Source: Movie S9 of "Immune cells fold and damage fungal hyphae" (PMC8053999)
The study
The authors film macrophages in culture with filaments of the fungus Candida albicans, and examine how the immune cells physically handle long fungal cargo and what parts of the macrophage are involved.

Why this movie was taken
It follows one macrophage and one relatively short filament. The macrophages are mouse bone marrow-derived (BMDMs). The fungus is the tup1Δ mutant, which lacks a repressor of hyphal development and constitutively forms filaments; the legend distinguishes a yeast part and a hyphal part. It was fixed before use (thimerosal in the methods), so it is dead and does not grow. The macrophage of interest starts centre stage. Single greyscale transmitted-light panel, no fluorescent marker. The methods describe a spinning disk microscope with a ×20 objective for most such movies. The movie represents 200 min; with 181 frames this would be about 1.1 min per frame, but the methods give 1 or 2 min intervals, so the exact interval is unsure. No clock or scale bar.

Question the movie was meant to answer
What, if anything, happens to the shape and integrity of a dead fungal filament during its encounter with a macrophage?

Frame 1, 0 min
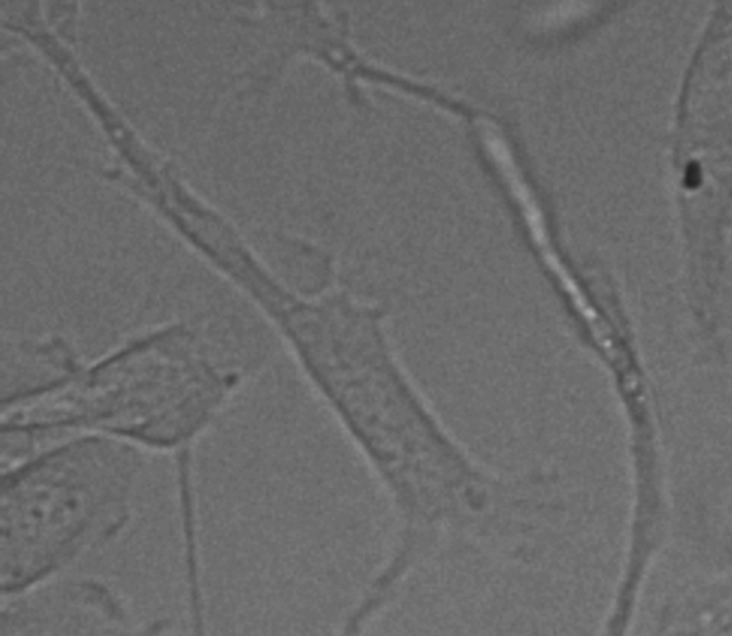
Bone marrow-derived macrophages are crawling phagocytes that probe their surroundings with actin-rich protrusions. In other work, receptors such as Dectin-1 and the integrin CR3 recognise sugars of the *Candida* wall, and actin then drives membrane around the particle to form a phagosome. A filament is hard cargo: it can be longer than the cell, and its glucan-chitin wall is stiff. Because this tup1Δ filament is dead, it cannot grow, turn or push, so sustained bending or breakage during contact would point to force from the macrophage, although wall digestion could weaken it and fixation may have altered its stiffness.

For now the central macrophage looks spread and polarised, and not visibly engaged with cargo. Its granular body is flat, with a long, narrow process at one end and a broad, thin, faintly ruffled margin at the other. That margin is probably the leading lamella, but a single frame cannot show direction of travel. I see no filament I can confidently identify in or on this cell. The neighbouring elongated cell has a bright, refractile core, which could be a thick cell body or, less certainly, enclosed material. The thin straight strand from another macrophage's corner is probably a cell process or retraction fibre, though a hypha cannot be excluded.

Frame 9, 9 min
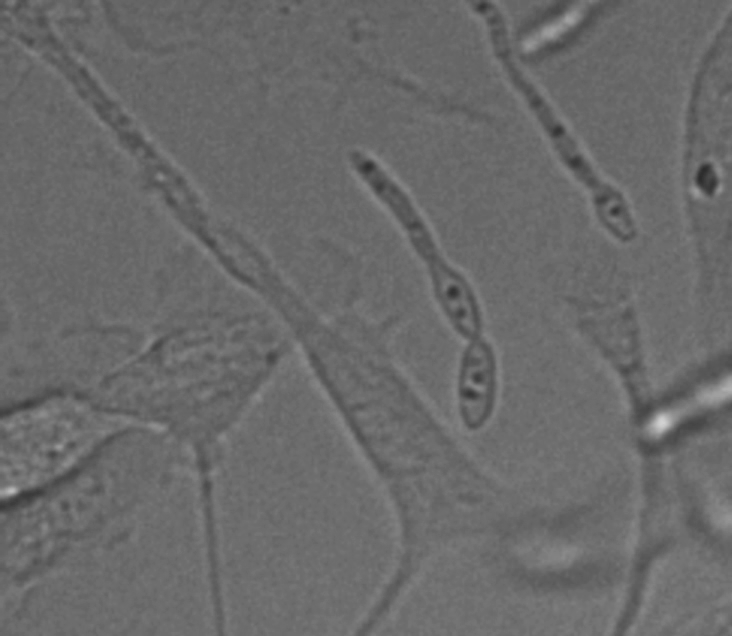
Dead fungus is settling onto the culture from the medium, so prey is arriving by gravity and drift rather than being found by a migrating macrophage. A filament lands between the central macrophage and its elongated neighbour by 8 min: a short hypha joined to two oval, yeast-like compartments in a chain. It already bends slightly at the narrow junctions with no visible macrophage contact, which makes this its baseline shape. The central cell keeps its polarised form while its small flank protrusions flatten and its thin margin remodels, probably ordinary actin turnover rather than a response to this cargo.

The neighbour's bright core now looks like a filament still settling above focus, not cell body or enclosed material. Once sharp, that filament's yeast end overlaps the neighbour's tip, then shifts clear of it by 4 min without visible bending or breakage. Drift or a pull at its far end, out of view, could explain this; touching was not enough for capture.

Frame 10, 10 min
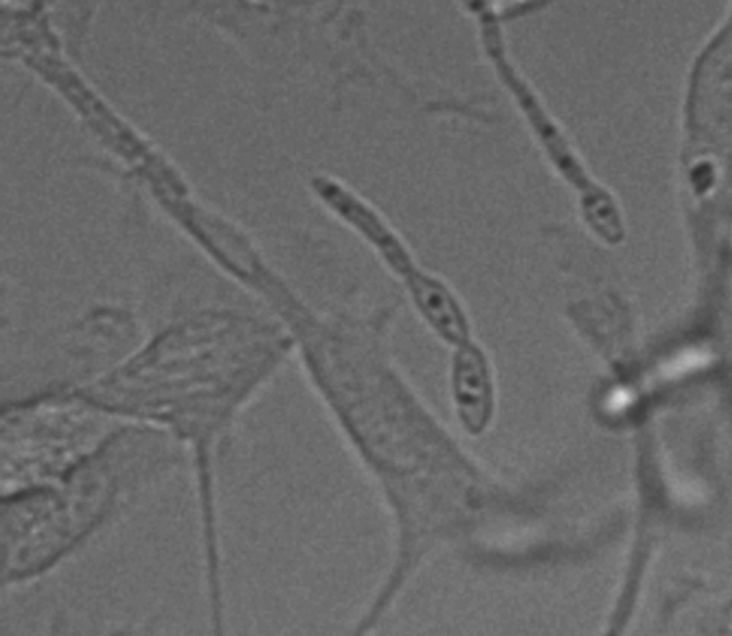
The filament has settled but is not yet held: over this step it swings as one piece about its outer yeast compartment, which stays almost in place while the hyphal tip sweeps toward the central macrophage's long process. The angles between hypha and yeast compartments hardly change, so this is turning without bending or breakage, and the narrow junctions keep their resting kink.

No protrusion visibly reaches the moving tip. The second filament's yeast end and the blurred filament over the neighbouring cell shift in broadly the same direction, so slow medium flow is the simplest explanation, and it favours drift for the earlier shift as well. The outer yeast may be weakly stuck to the dish or to a margin of the macrophage too thin to see; a pull through such a contact cannot be excluded.

The central macrophage remains elongated, with only slight remodelling of its process and thin margin, and shows no phagocytic cup.

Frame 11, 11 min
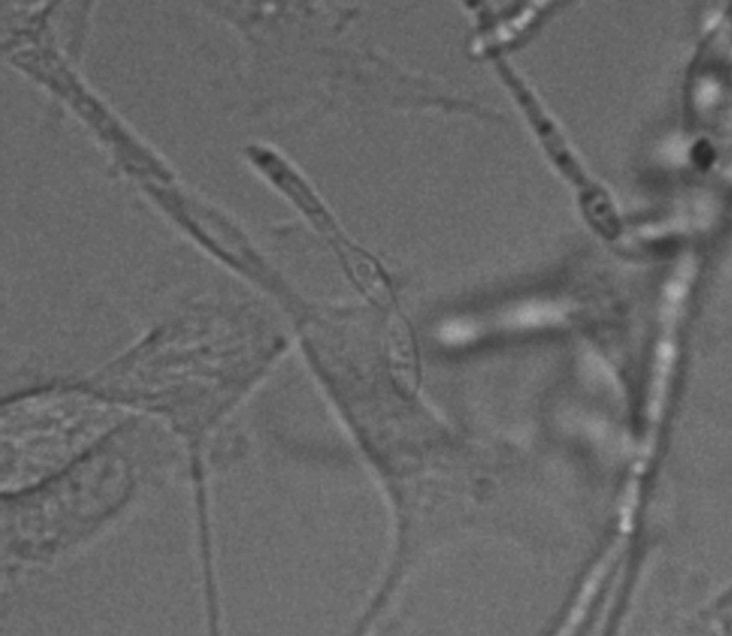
The filament has made its first apparent contact with the central macrophage. It slid sideways as one piece until its outer yeast compartment overlapped the cell's flank, with the hyphal tip still free beside the long process. The angles at both narrow junctions are unchanged, so nothing bent or broke. The outer yeast moved too, so any anchor it had was weak.

Medium flow probably delivered it. More filaments have drifted in above focus around the neighbour, and if the blurred filament there is the one seen earlier, it moved farther in the same direction. The second filament barely shifted, perhaps because it is better held, so a pull by the macrophage cannot be excluded.

The macrophage's thin margin now reaches the yeast-bearing part, but no cup encloses it. In other work, wall-sugar receptors would begin engaging at such contacts. The paler yeast compartments probably reflect tilt or focus, not digestion or leakage.

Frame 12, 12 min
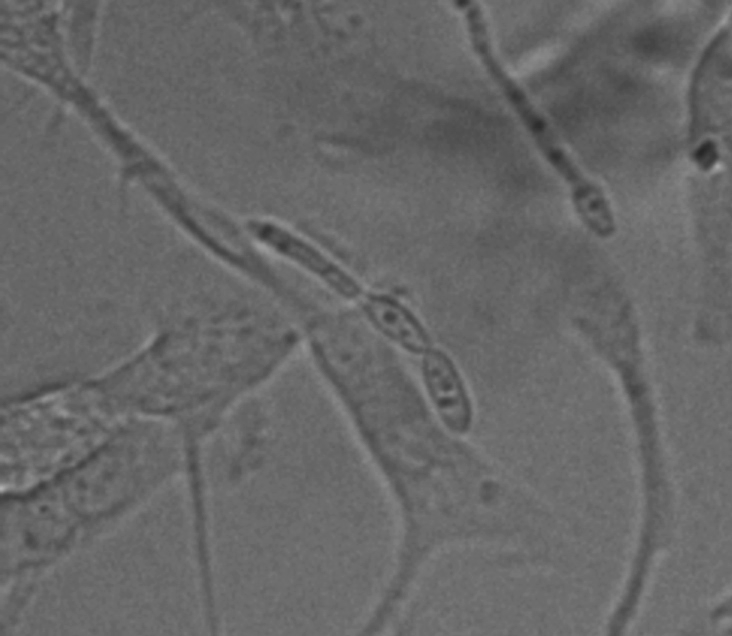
The contact at 11 min was not a firm hold. The filament has slid along the macrophage and turned as one piece, so its outer yeast compartment now lies along the flank edge instead of overlapping the cell body, while the hyphal tip has come up against or very near the long process. Both narrow junctions keep their angles, so again nothing bent or broke. The yeast compartments are crisp again, confirming that their paleness was tilt or focus.

A faint edge now runs along the far side of the hypha, with small bumps beside the inner yeast. This could be thin macrophage membrane reaching under or past the cargo, but no cup is visible. Medium movement probably still contributes: the blurred filaments over the neighbour are gone, exposing a flat, tapering cell. However, the second filament shifted only slightly, in the opposite direction, so uniform flow explains this step less well and an early actin-driven pull remains possible.

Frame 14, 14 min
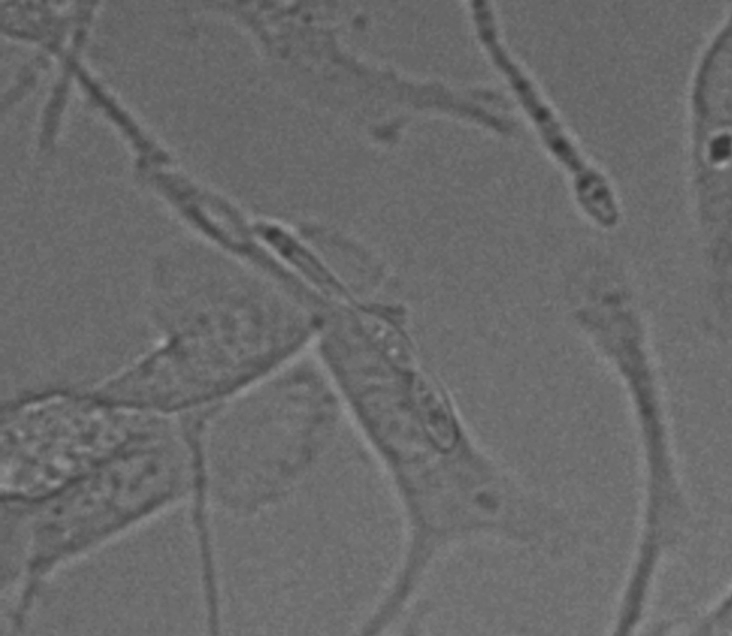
The central macrophage now appears to be engulfing the filament, starting at the yeast end. At 12 min the yeast compartments lay along the flank. By 14 min they sit inside the cell outline, with the cell's edge passing around their outer side. The filament has shifted only slightly, so the macrophage has mostly spread over or under it, as actin-driven phagocytic extension would do. Overlap alone cannot prove a sealed phagosome, and the cargo's lower contrast could reflect focus as well as surrounding cytoplasm.

The hypha still lies mostly outside the main body, against the long process. The faint edge beside it has broadened into a thin, bowed veil ending near the inner yeast, which strengthens the idea of a membrane sheet there.

The chain looks straighter at 13 min, then regains most of its resting kink. That could be tilt or brief loading; no break is visible. The second filament hardly moves, which favours the macrophage acting over flow.

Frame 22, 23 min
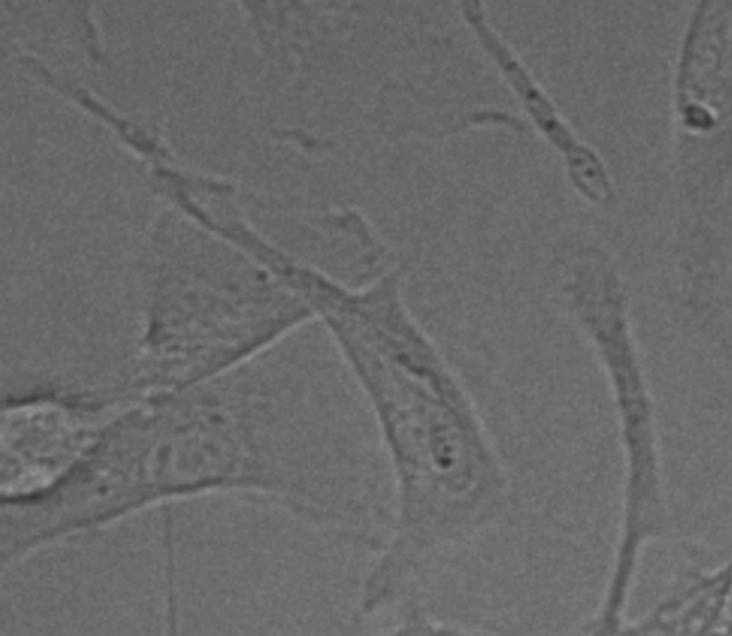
The macrophage has drawn the whole short filament inward, probably completing or nearly completing phagocytosis. Until about 16 min the hypha still lay beside the long process, with a small looped ruffle over the inner yeast. By 18 min the yeast end had moved farther along the flank while the outlying hypha had disappeared into the cell outline. Dark granules at the base of the process probably mark the hyphal tip, although host vesicles could look similar. Their displacement roughly matches that of the yeast, suggesting that the filament slid in as one piece, probably pulled by actin-driven membrane movement.

Over the next few minutes the flank spread past the cargo, and both yeast compartments now lie inside its edge. This cannot prove that a phagosome has sealed.

The outer yeast briefly brightened near 20 min, most likely from tilt. Its junction with the inner yeast may now be slightly more bent, but changing focus makes this uncertain. No break is visible, though the hypha is too indistinct to judge its integrity.

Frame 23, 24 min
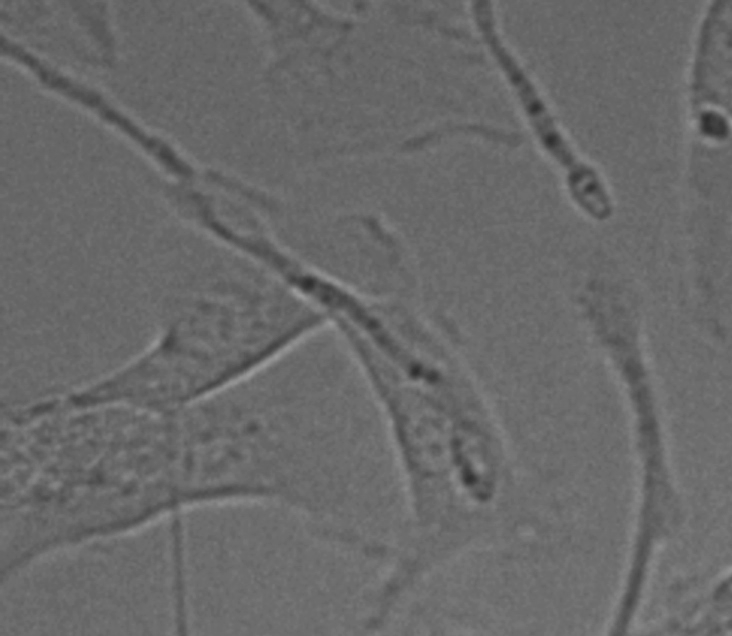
The macrophage now holds the filament as internalised or nearly internalised cargo, and the main gain here is that the hypha can be judged again. The whole field shifts and refocuses in this step, so the sudden sharpness is not new uptake. The hypha runs as a dark, granular rod from the base of the long process into the cell body. The pair of dark granules at the rod's inner end has about the spacing seen in the inner yeast-like compartment before uptake, so that compartment is still joined in line with the hypha. This strengthens the 23 min reading that the hyphal tip lies at the process base.

The hypha looks continuous and only gently curved, with no break along its visible length. The filament still turns by roughly its resting angle where the inner compartment should meet the outer one, and there continuity is less clear. After allowing for the field shift, the outer yeast granules sit slightly farther from the inner pair. Actin-driven pulling could be shifting the yeast end, but different granules coming into focus would look the same. Whether the phagosome has sealed remains unresolved.

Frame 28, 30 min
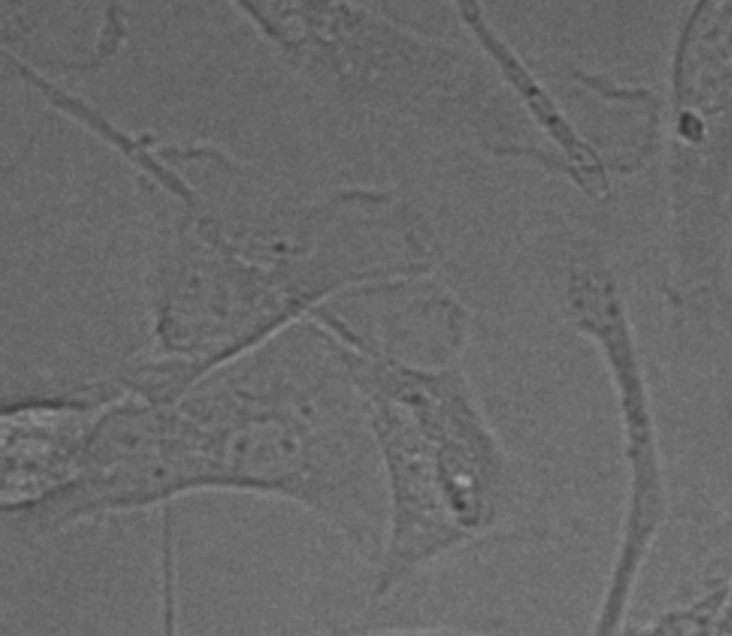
The macrophage now handles the filament as internal cargo, carrying it a little farther into the cell body. Most of this movement occurs by 27 min: the paired granules of the inner yeast-like compartment and the outer yeast end move similarly away from the process base, more than the surrounding cells do. Their spacing changes little, so the filament probably moves as one piece, and nothing here shows that the 24 min offset was progressive bending.

A change of focus around 28 min lowers contrast across the field, so the hypha's fading and the bright spot in the yeast are not evidence of breakage or digestion. Continuity at the junction between the two yeast compartments remains unproven.

The macrophage is also reshaping. Its opposite, tapered end shortens. The rounded lobe beside the process base keeps its own outline, so it probably belongs to a separate, very thin macrophage spreading alongside rather than to the host. The long process thins and no longer appears continuous by 30 min; retraction or defocus could explain this. Thin membrane folds also come and go around the second filament, suggesting that another macrophage is probing it.

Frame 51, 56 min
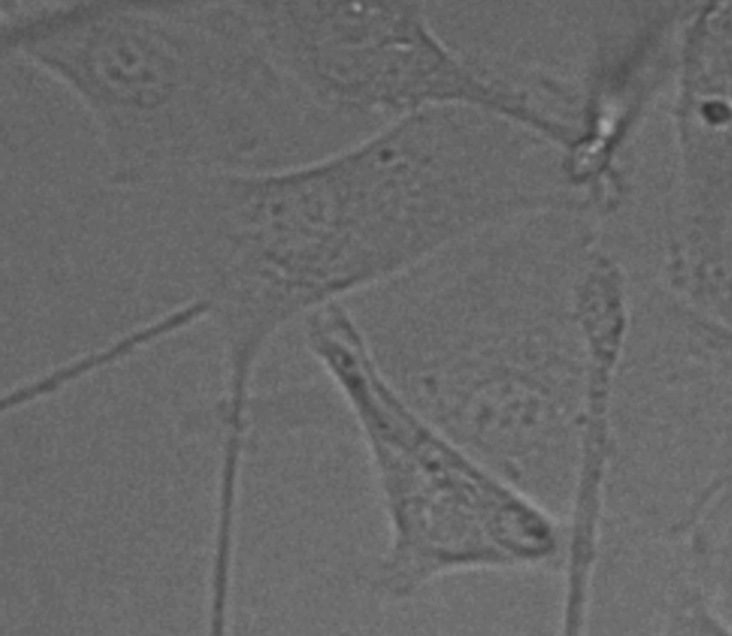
The macrophage keeps the filament as one piece of internal cargo and begins to bend it away from its resting kink. By 39–42 min the outer yeast compartment forms a dark club near the cell's end, while the long process withdraws to a blunt stump holding a cluster of dark granules. These granules probably mark the hyphal tip: they lie almost as far from the outer yeast as the tip did in the free filament, so they argue for an unbroken filament. The granules seen nearer the yeast at 30 min were those of the inner compartment.

By 53–54 min the whole chain can be followed again, from the tip granules through the hypha to the inner compartment. The outer compartment meanwhile turns through the straight position and about 10° to the opposite side. By 56 min it lies in an oval outline at the cell's corner, which suggests a tight phagosome but does not prove sealing. Pulling by actin and myosin could turn it, though no machinery is visible.

A very thin macrophage, with its own granular nuclear region, now lies alongside.

From about 45 min the second filament's hypha swings widely around its yeast end, which stays nearly in place. The yeast end is therefore probably held by a cell while flow swings the free hypha. Another macrophage's process reaches that end by 56 min.

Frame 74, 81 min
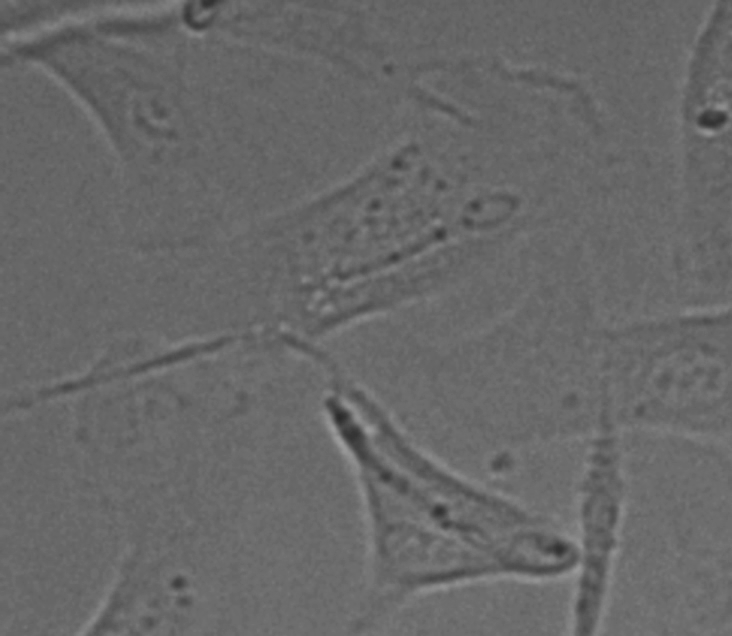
The macrophage is bending a still continuous filament. From about 58 min the hypha stands out as a dark rod in the blunt process. It leads to the paired granules of the inner yeast-like compartment, and two fine lines beyond them are probably that compartment's walls: they end where its far pole should lie. At 71–80 min they run almost into the narrow end of the outer compartment's oval outline, so the two compartments look joined, although the junction itself is not sharply traced.

The cargo therefore spans the cell as a shallow arc. The outer compartment turns away from the hyphal axis mainly by 64–69 min, then largely holds; it has swung about 40° from its resting kink, to the opposite side. The adjacent cell margin becomes concave. Actin and myosin pulling on both ends could bend a dead filament this way, but this movie does not show the machinery.

The second filament is now engulfed and folded. By about 63 min its yeast-bearing arm lies within the large neighbour while its far arm, marked by granules, leaves at roughly a right angle in a narrow process. The fold then probably tightens to 30–50° as the far arm is drawn in. The arms add up to a constant length, so the granules are probably hypha rather than vesicles and no piece has been lost. That macrophage also withdraws a long process.

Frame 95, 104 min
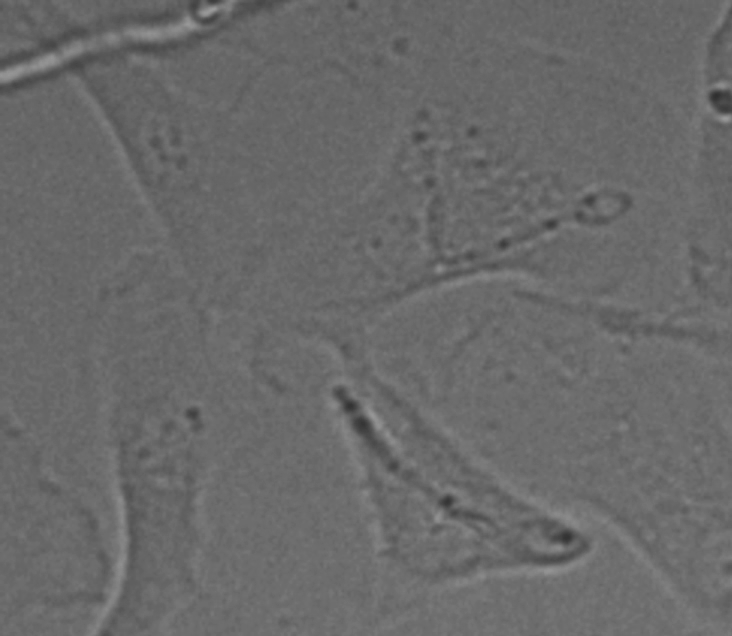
The macrophage is holding its folded cargo in a steady posture, with no further bending over this interval. The hyphal rod, the granules of the inner yeast-like compartment and the outer yeast compartment keep nearly the same spacing and angles, even as focus changes.

The slender neighbour touching the yeast-bearing corner withdraws from about 84 to 93 min without visibly altering the cargo, so that contact was probably not maintaining the bend. Sustained pulling by the host could hold it, or the dead wall may have deformed permanently; steady shape cannot separate these. A broad, thin macrophage margin later comes alongside the same corner.

The fine lines of the inner compartment's walls still end just short of the outer oval, so continuity there remains likely but unproven.

The large neighbour migrates away, carrying the second filament, and its strand thins and disappears from view. That filament stays folded, but its corner is probably opening: the yeast-bearing arm and the line of granules meet at roughly 50–60° by the mid-90s and about 75–80° by 104 min, while both arms keep their lengths. The pull that closed the fold may be easing.

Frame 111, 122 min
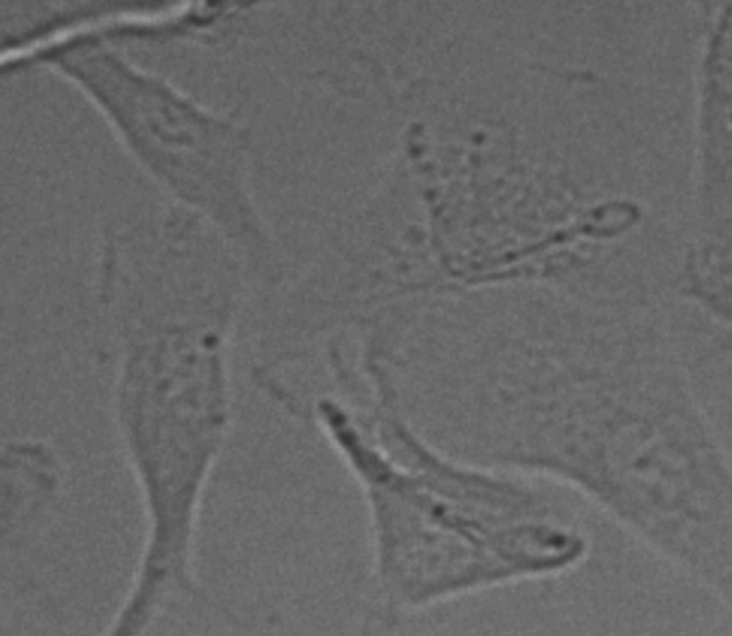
The macrophage is keeping its cargo folded. The hyphal rod, inner yeast-like compartment and outer yeast compartment turn together by only a few degrees and keep almost the same spacing through repeated refocusing, so there is no new break. The inner compartment's two fine walls still run almost to the outer oval, consistent with continuity, though the junction itself is not traced. The outer compartment may tilt slightly further from those lines, but its outline also sharpens, so further bending is uncertain.

The host meanwhile reshapes around this stable cargo: a pale pocket, perhaps a vacuole or membrane fold, persists beside the rod from 108 min, and its flank becomes concave as a thin macrophage spreads alongside.

The second filament keeps a sharp corner that opens only slightly, to about a right angle, and its two arms keep their lengths. Two macrophages therefore hold filaments folded without visible breakage at this stage, the second one bent within the hypha itself rather than beside the yeast.

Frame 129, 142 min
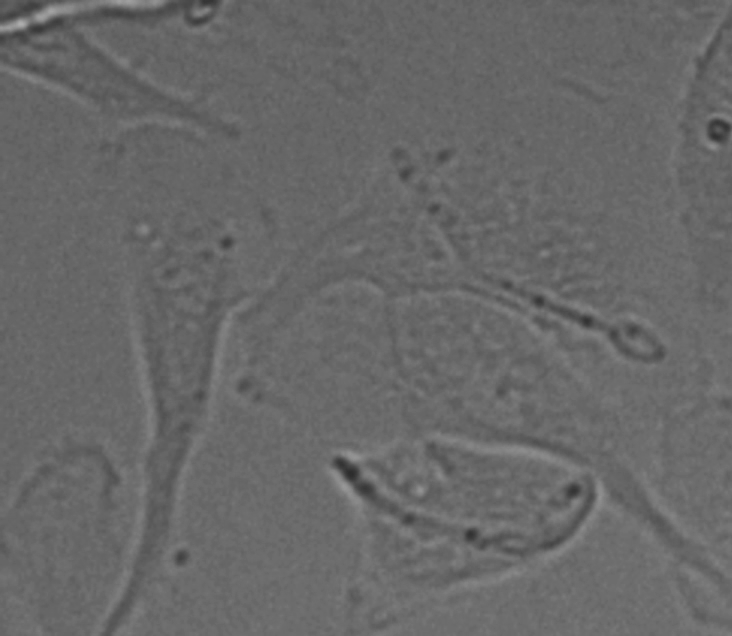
The macrophage has resumed folding the filament, ending the pause seen from 81 min. Until about 129 min the cargo hardly changes. The outer yeast compartment then swings steadily toward the hyphal-tip side, turning some 30° beyond the smaller rotation of the hyphal rod, so the whole filament now curves like a hook. The bend lies mainly at the junction between the inner and outer yeast compartments, where the inner compartment's walls now appear to run into the outer outline. The distance from the outer compartment's main granule to this junction barely changes, so the two are probably still joined. The host rounds up with the cargo, its concave flank becoming convex, which fits actomyosin pulling the ends together. The adjoining thin macrophage narrows into a tail beside the yeast end, so a tug from outside remains possible.

In the large neighbour, the second filament's corner opens from roughly a right angle to about 150°. If both arms are hypha, that fold is a flexible hinge or springs back, perhaps as pulling eases, and a partial fracture there cannot be excluded.

